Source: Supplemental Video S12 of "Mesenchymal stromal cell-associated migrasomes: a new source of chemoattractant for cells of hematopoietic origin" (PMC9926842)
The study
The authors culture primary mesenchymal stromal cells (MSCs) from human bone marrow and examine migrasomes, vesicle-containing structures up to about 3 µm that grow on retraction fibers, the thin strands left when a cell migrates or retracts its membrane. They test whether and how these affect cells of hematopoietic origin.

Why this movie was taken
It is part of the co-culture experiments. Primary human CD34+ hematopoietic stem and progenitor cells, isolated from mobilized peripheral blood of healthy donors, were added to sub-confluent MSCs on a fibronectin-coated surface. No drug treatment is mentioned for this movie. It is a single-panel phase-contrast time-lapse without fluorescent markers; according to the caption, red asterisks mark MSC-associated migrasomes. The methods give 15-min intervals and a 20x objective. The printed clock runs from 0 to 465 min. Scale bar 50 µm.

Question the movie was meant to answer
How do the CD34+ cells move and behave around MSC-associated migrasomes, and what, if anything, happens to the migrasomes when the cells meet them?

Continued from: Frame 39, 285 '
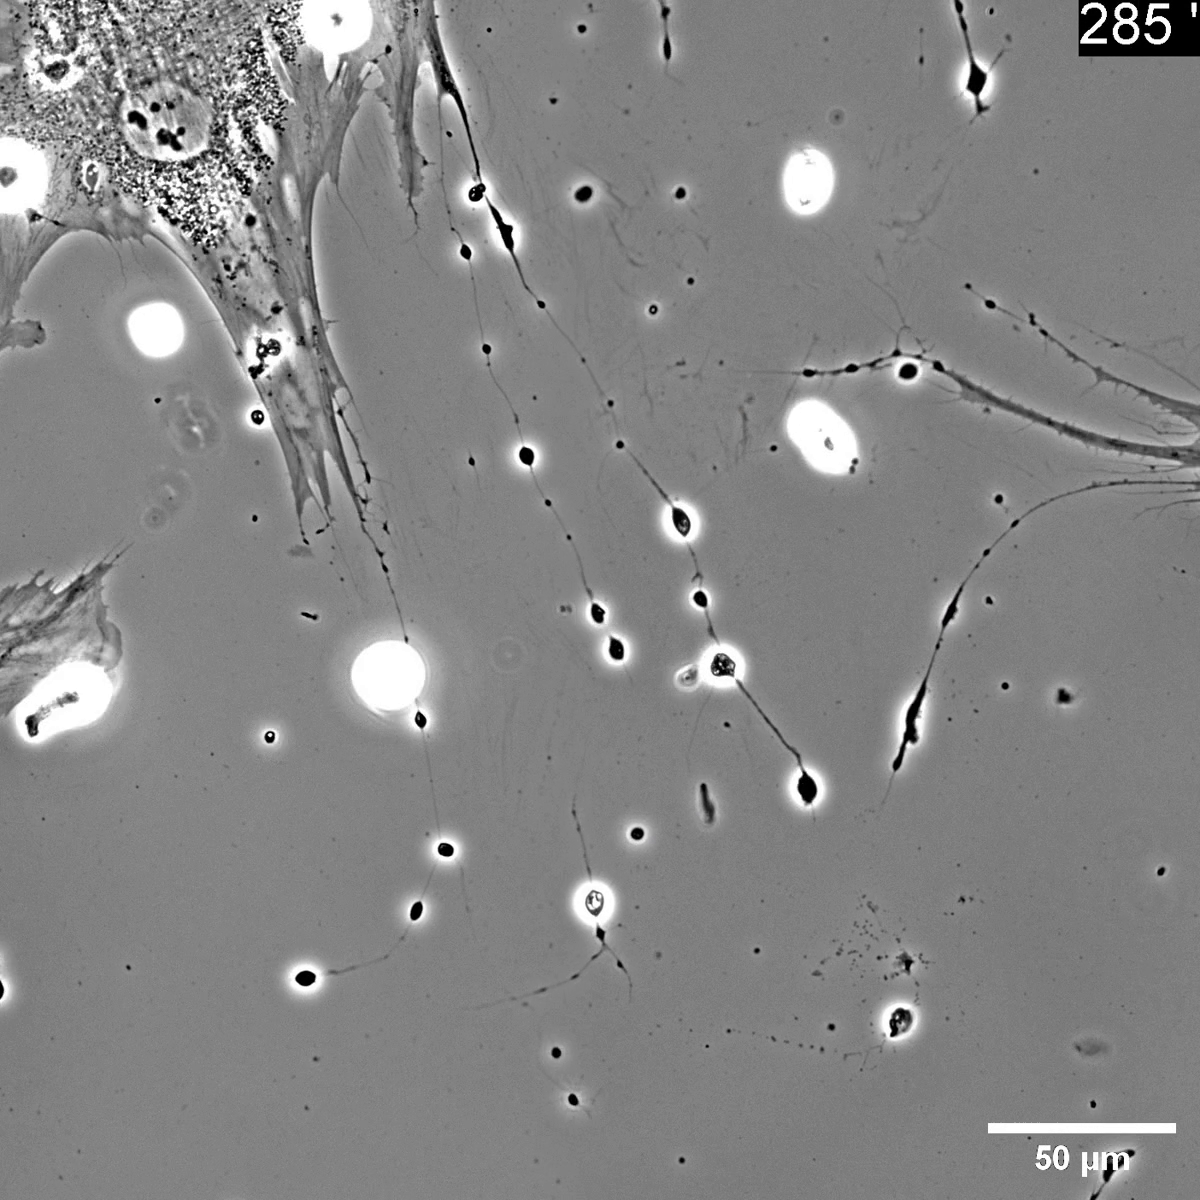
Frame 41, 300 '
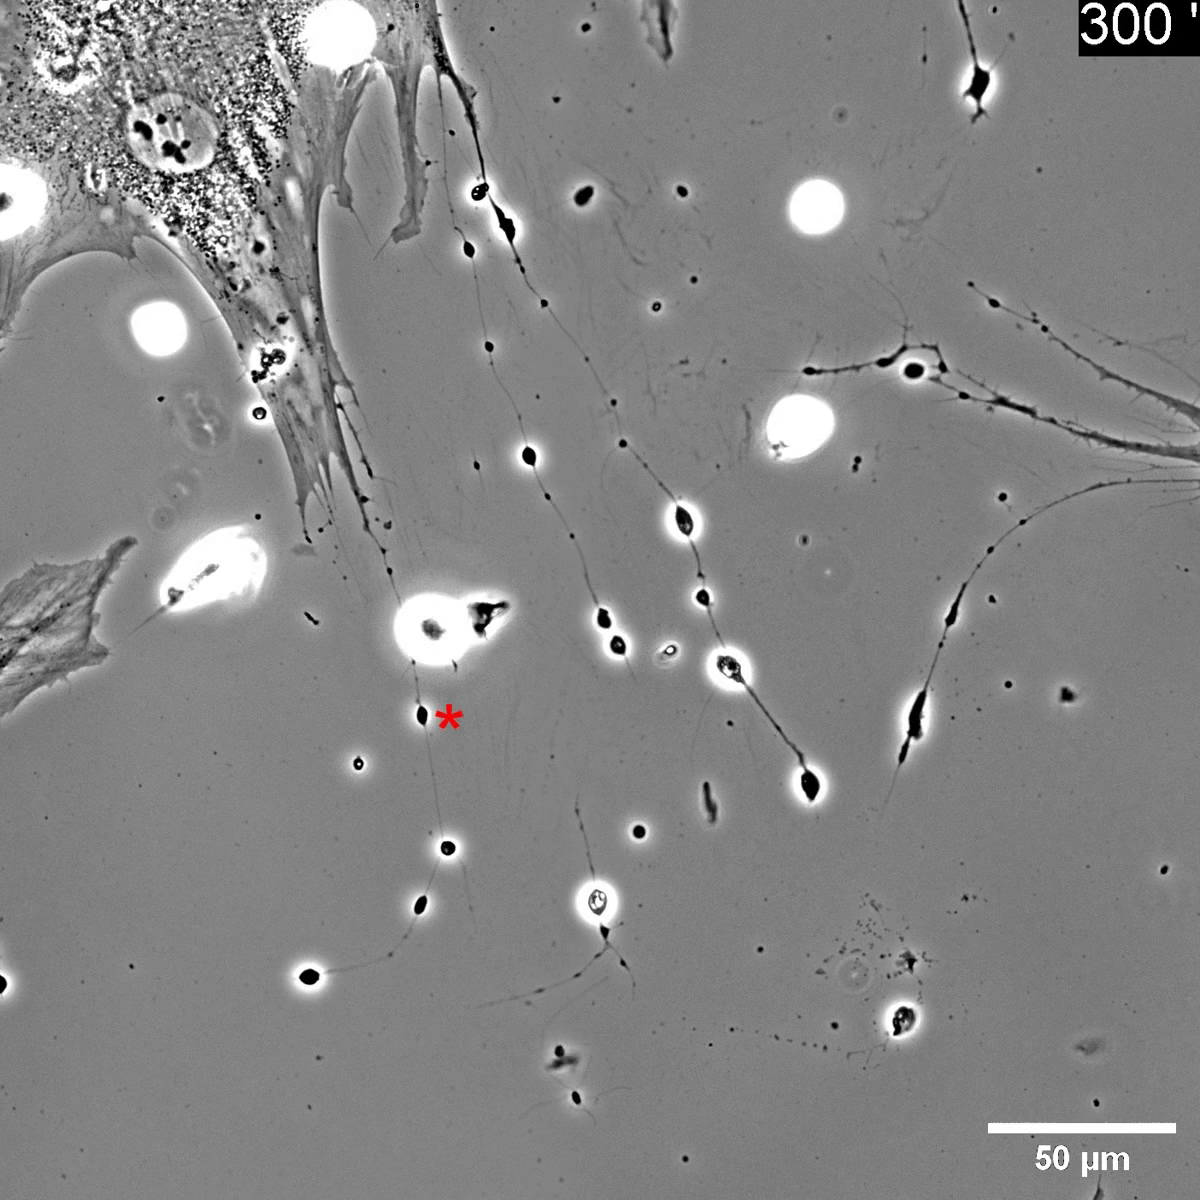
The fiber-borne swelling, now marked, survives the end of contact with its progenitor. The cell repolarises and shifts about 17 µm back up the fiber toward the larger MSC, leaving the dark swelling intact and anchored. Its new dark, angular lobe is probably a flattened protrusion or uropod, though captured stromal debris cannot be excluded; it is not this swelling.

The progenitor at the neighbouring stromal lamella probably breaks away, covering about 53 µm (3.5 µm/min) with a broad, veil-like front and a thin trailing tail. The dark rod noted earlier travels with it, so it was not simply lying on the substrate. It may be a fold or organelle-dense region, or carried material. The progenitor near the second MSC moves off its pair of loose particles, leaving them in place.

Without visible progenitor contact, the second MSC's process thins and splits into beaded strands, two swellings on the neighbouring strand draw closer, and the larger MSC extends a lobed lamella, so stromal retraction and protrusion continue together.

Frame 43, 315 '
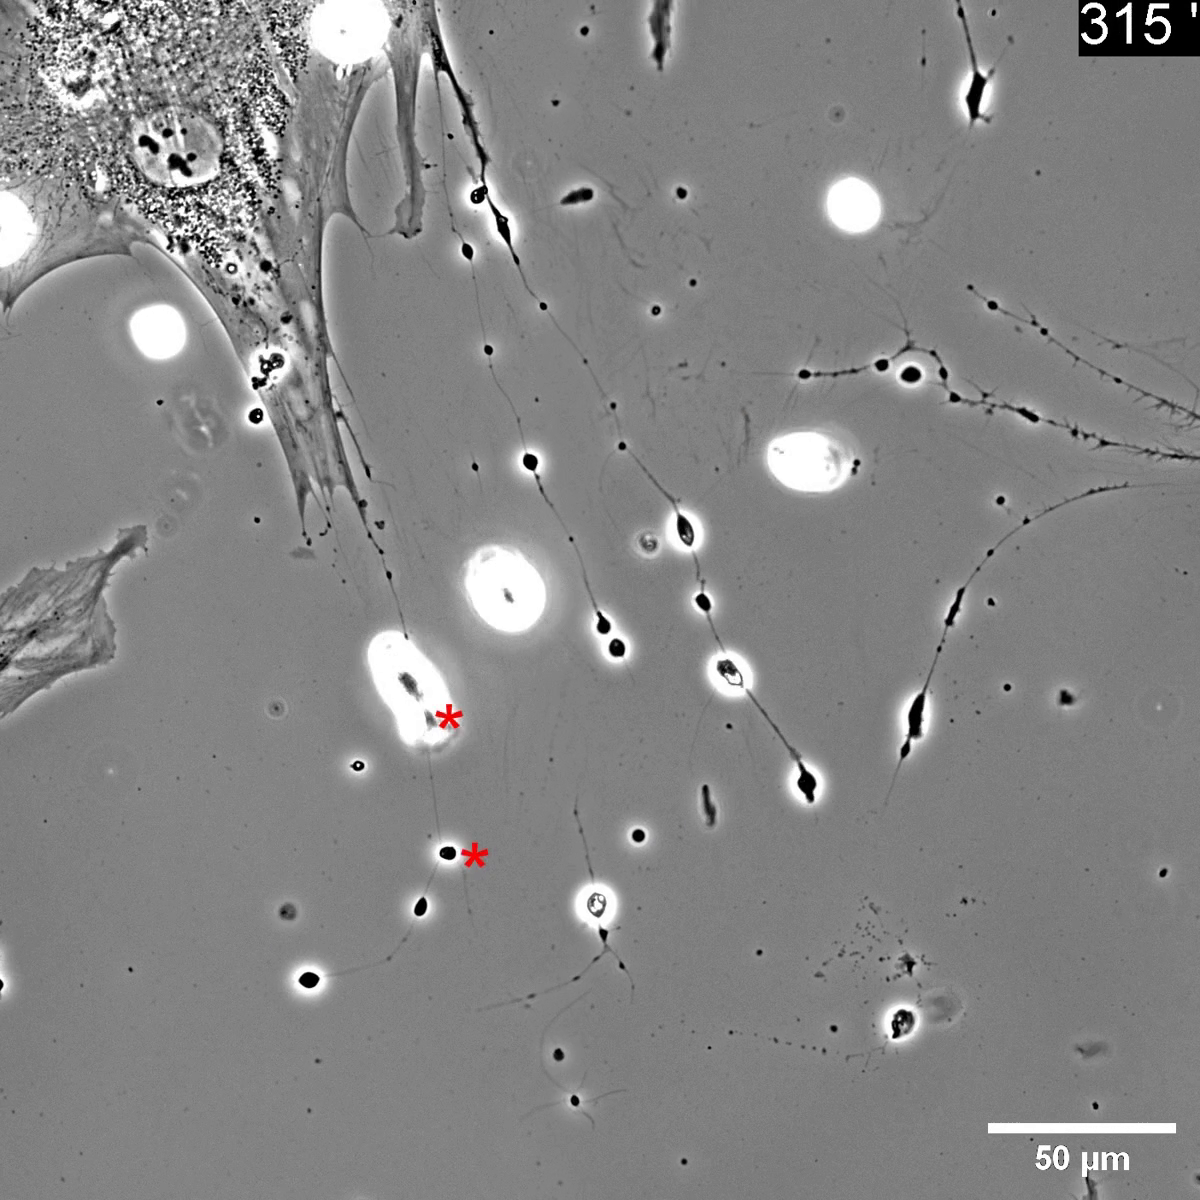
A progenitor is again engaging the marked fiber-borne swelling, so the stromal fiber seems to be a site of repeated, reversible contact. The cell is elongated along the fiber and lies over the swelling. A dark patch near its lower end sits close to the swelling's earlier position, and the fiber still emerges from both ends without sharp bending, so overlap fits better than removal, but uptake cannot be judged. The fast progenitor has probably arrived here, crossing about 59 µm (4 µm/min), while the earlier fiber cell rounded up nearby: the cell on the fiber carries an elongated dark streak like the fast one, and the rounded cell a compact spot like the earlier fiber cell. The reverse, with the fiber cell sliding back about 17 µm, cannot be excluded at 15-min sampling. The angular lobe has vanished without visible remnants, favouring a retracted protrusion over debris, although uptake remains possible. The newly marked swelling farther down the fiber is untouched.

The second MSC's broad processes have collapsed into thin, beaded, spiky strands, consistent with cytoplasm withdrawing and leaving retraction fibers. Beside them, a progenitor shifts back about 10 µm to the loose particle pair, which stays at its edge.

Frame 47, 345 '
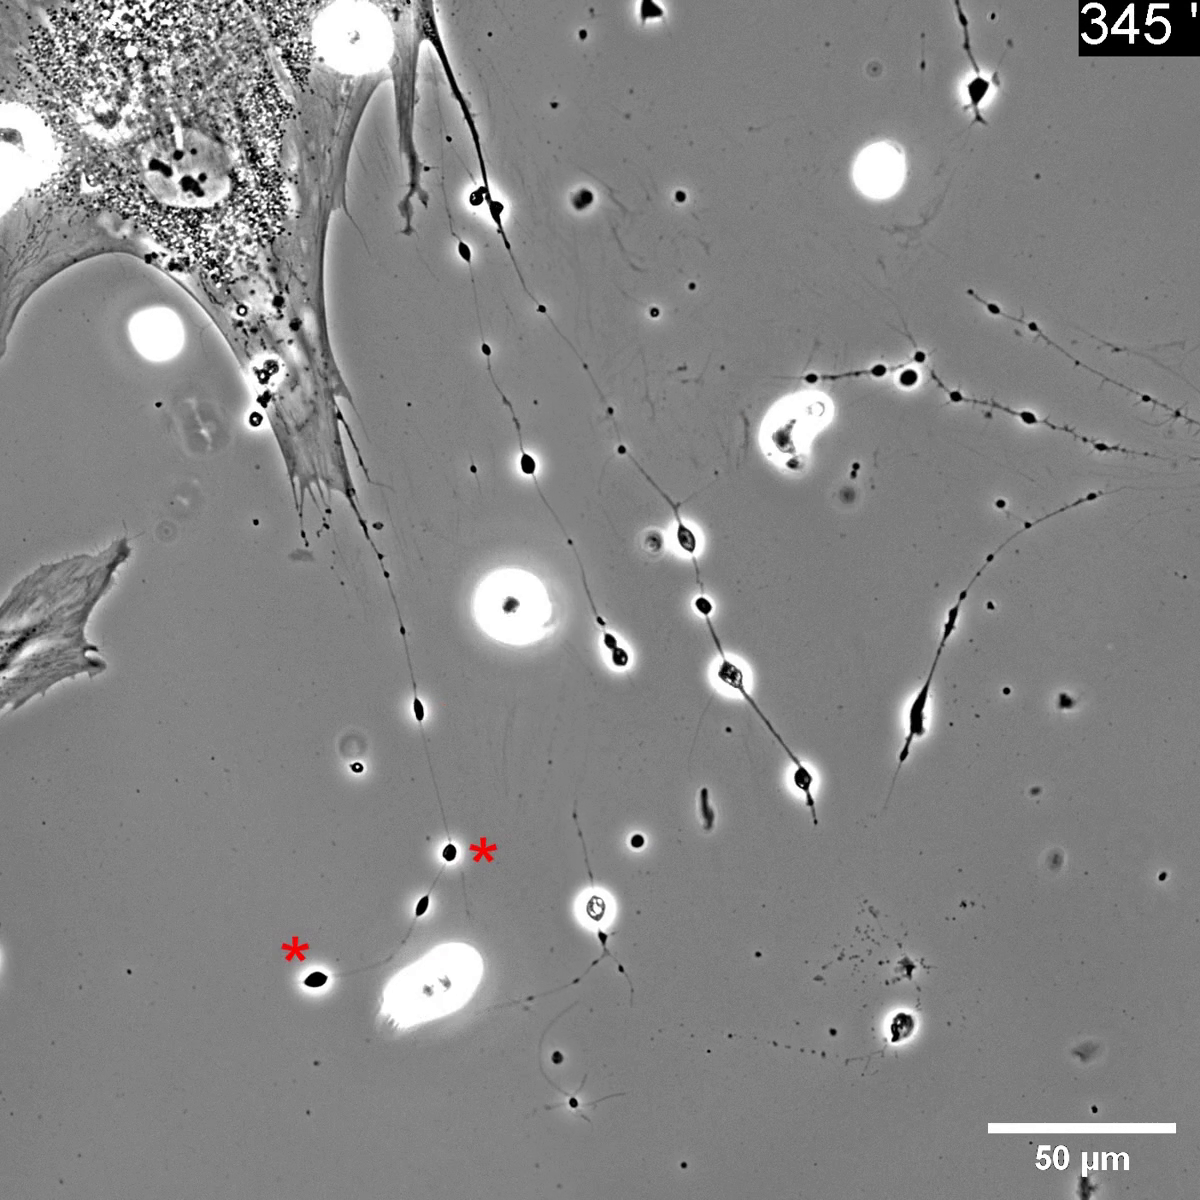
The progenitor on the larger MSC's fiber is now passing along a series of migrasome-like swellings without visibly removing the marked ones. It travels about 47 µm down the fiber by 330 min, roughly 3 µm/min, and uncovers the first marked swelling, still dark and tethered. That settles the 315 min uncertainty: the body was overlain, not engulfed whole. The cell then covers the second marked swelling, which reappears in place at 345 min as the cell moves another 34 µm. Its finely spiked end now points toward the newly marked terminal swelling, without touching it. The route could reflect contact guidance or adhesion to the fiber, though chance is possible; small-scale uptake would remain invisible.

The progenitor near the second MSC leaves its particle pair again and curls beside a beaded strand tip. Without visible progenitor contact, two swellings on a neighbouring strand come together, the long strand's terminal swelling grows a beaded tail, and spiky strands smooth into beads, probably as residual actin is lost and membrane tension rounds them.

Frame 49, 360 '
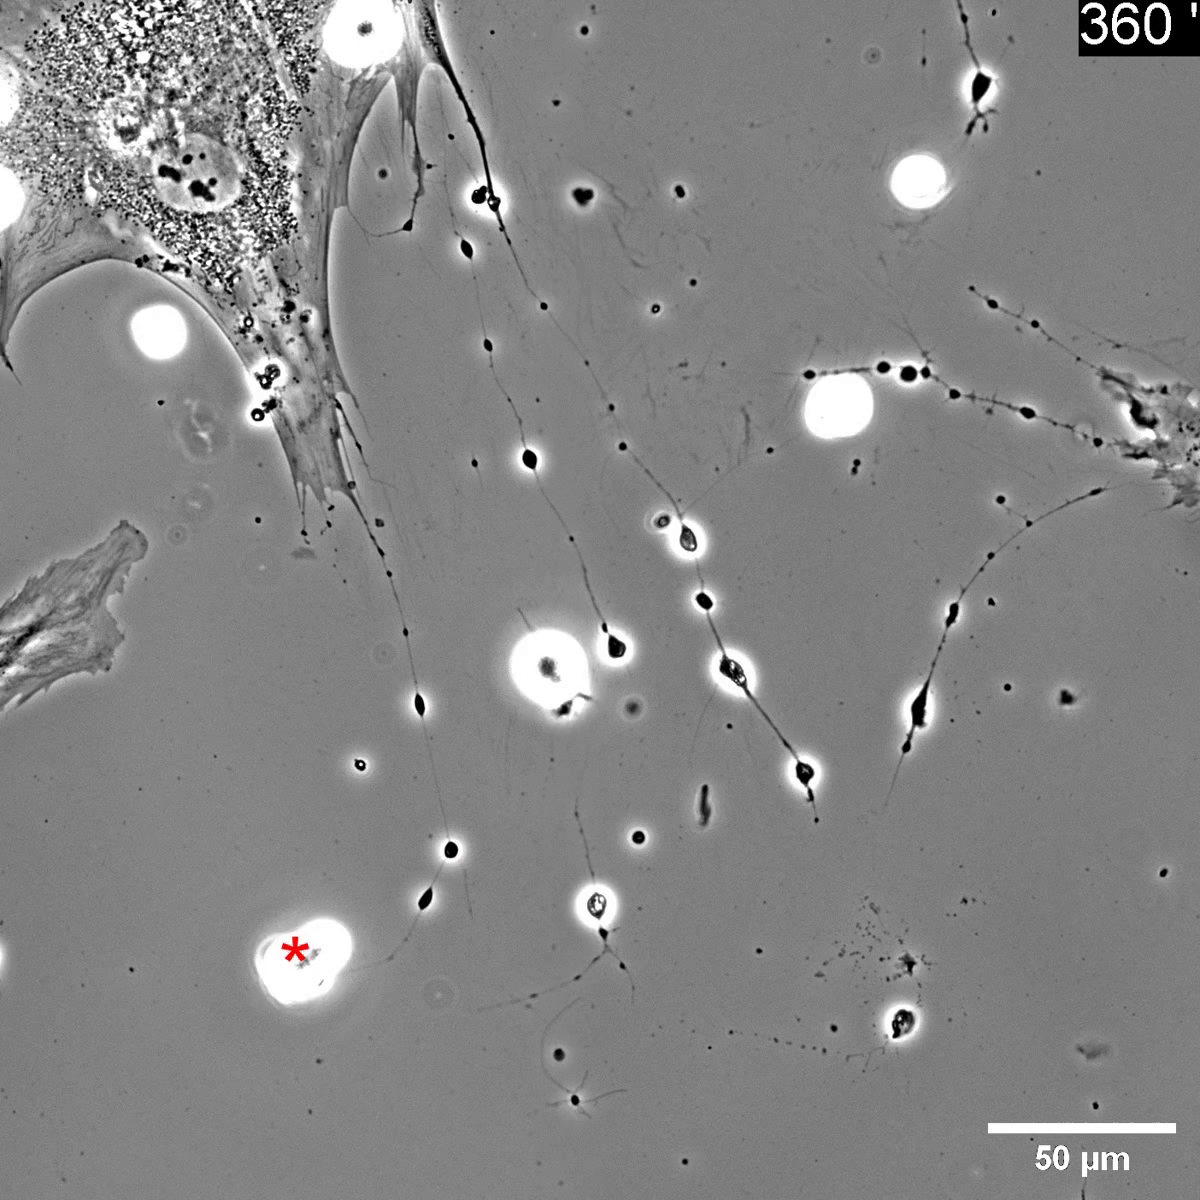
The progenitor on the larger MSC's fiber has reached the terminal marked migrasome, extending its path along the series. It crawls about 34 µm (roughly 2.3 µm/min) in the direction its spiked end pointed, then sits rounded over the migrasome's site. The fiber still runs unbent to the cell's edge, and the two swellings behind it remain dark and tethered. This is contact or overlap: the bright halo would hide a migrasome beneath or inside the cell, so uptake cannot be judged until it leaves.

Another progenitor shifts about 19 µm to the neighbouring strand's tip, where two swellings now form one body. Membrane tension could merge them, but here a progenitor's influence cannot be excluded. Its dark angular lobe may be a uropod or carried debris.

The progenitor near the second MSC uncurls and rounds up against the beaded strand, whose swellings persist. A ruffled lamella appears where those strands converge, probably the second MSC re-extending along its fibers, though a neighbouring cell is possible.

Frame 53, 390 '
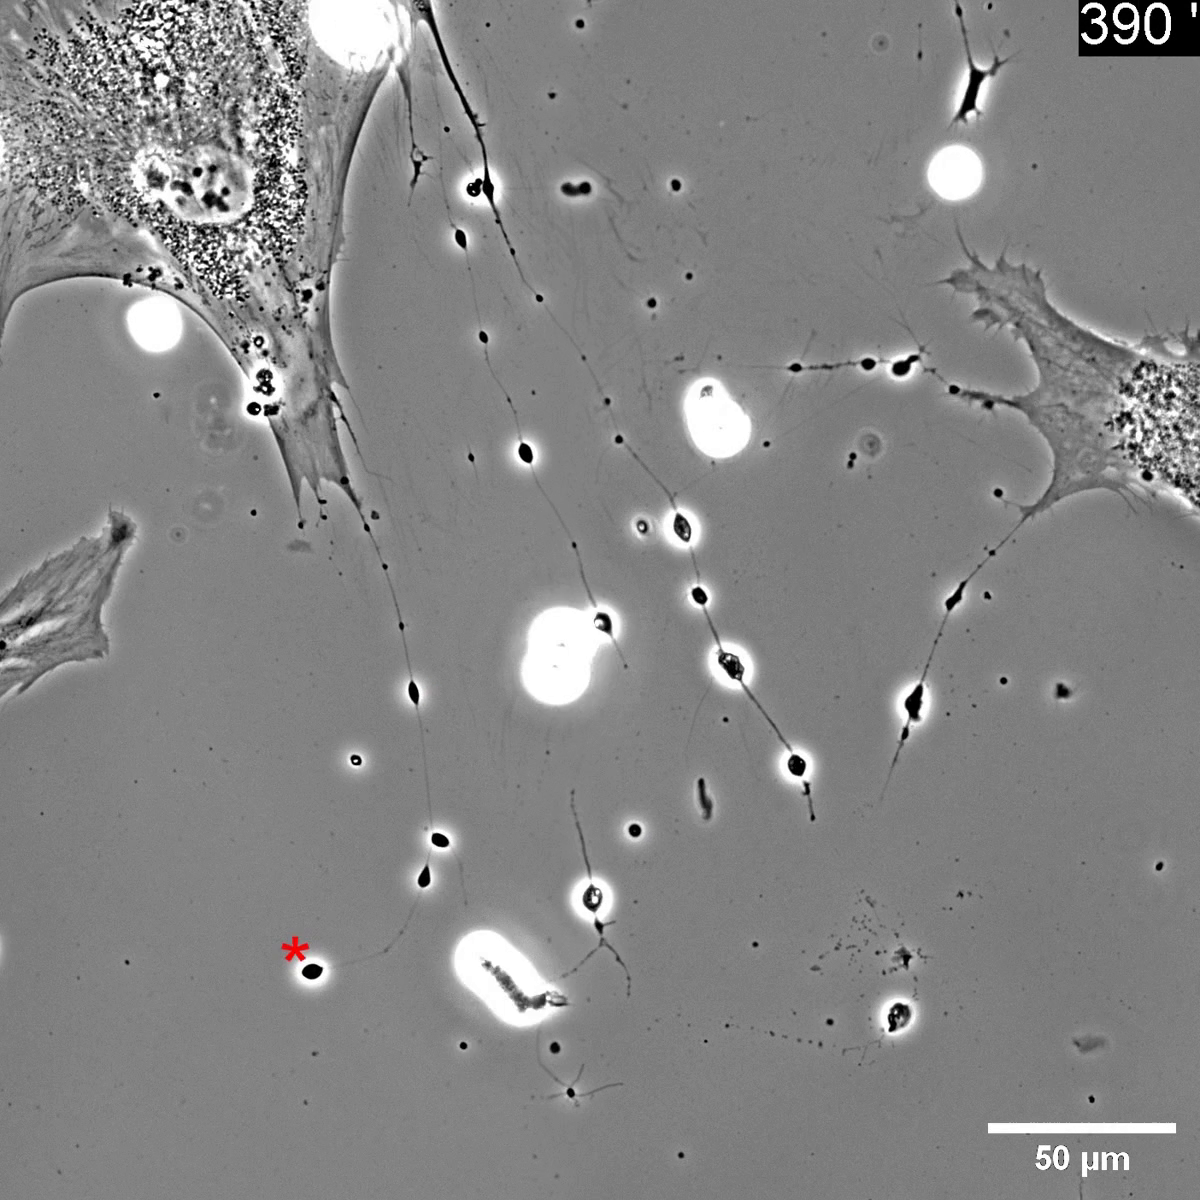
The terminal marked migrasome survives its encounter, so the 360 min overlap was not whole engulfment. The progenitor elongates and uncovers a dark body at its flank by 375 min, then crawls about 41 µm in 15 min (roughly 3 µm/min), leaving that body still tethered to its unbent fiber. The cell now overlies a branch of the refractile fragment's stalk. Small-scale uptake remains untestable here.

At the neighbouring strand's tip, another progenitor rounds up by 375 min, its angular lobe gone, and by 390 min constricts into two similar lobes, as a cell starting cytokinesis would, though its chromosomes are not visible. One lobe touches the terminal swelling, which shifts about 4 µm up the strand; traction from the cell or membrane tension could be responsible.

The second MSC, or possibly a neighbouring one, advances over its strands by roughly 40 µm with a spiky lamella, granular cytoplasm following. The lamella replaces the upper beaded strand, whether by reabsorbing or covering it, so retraction fibers may be reclaimed tracks. The nearby progenitor crawls off before two swellings on the remaining strand appear to merge, favouring membrane remodelling over progenitor action.

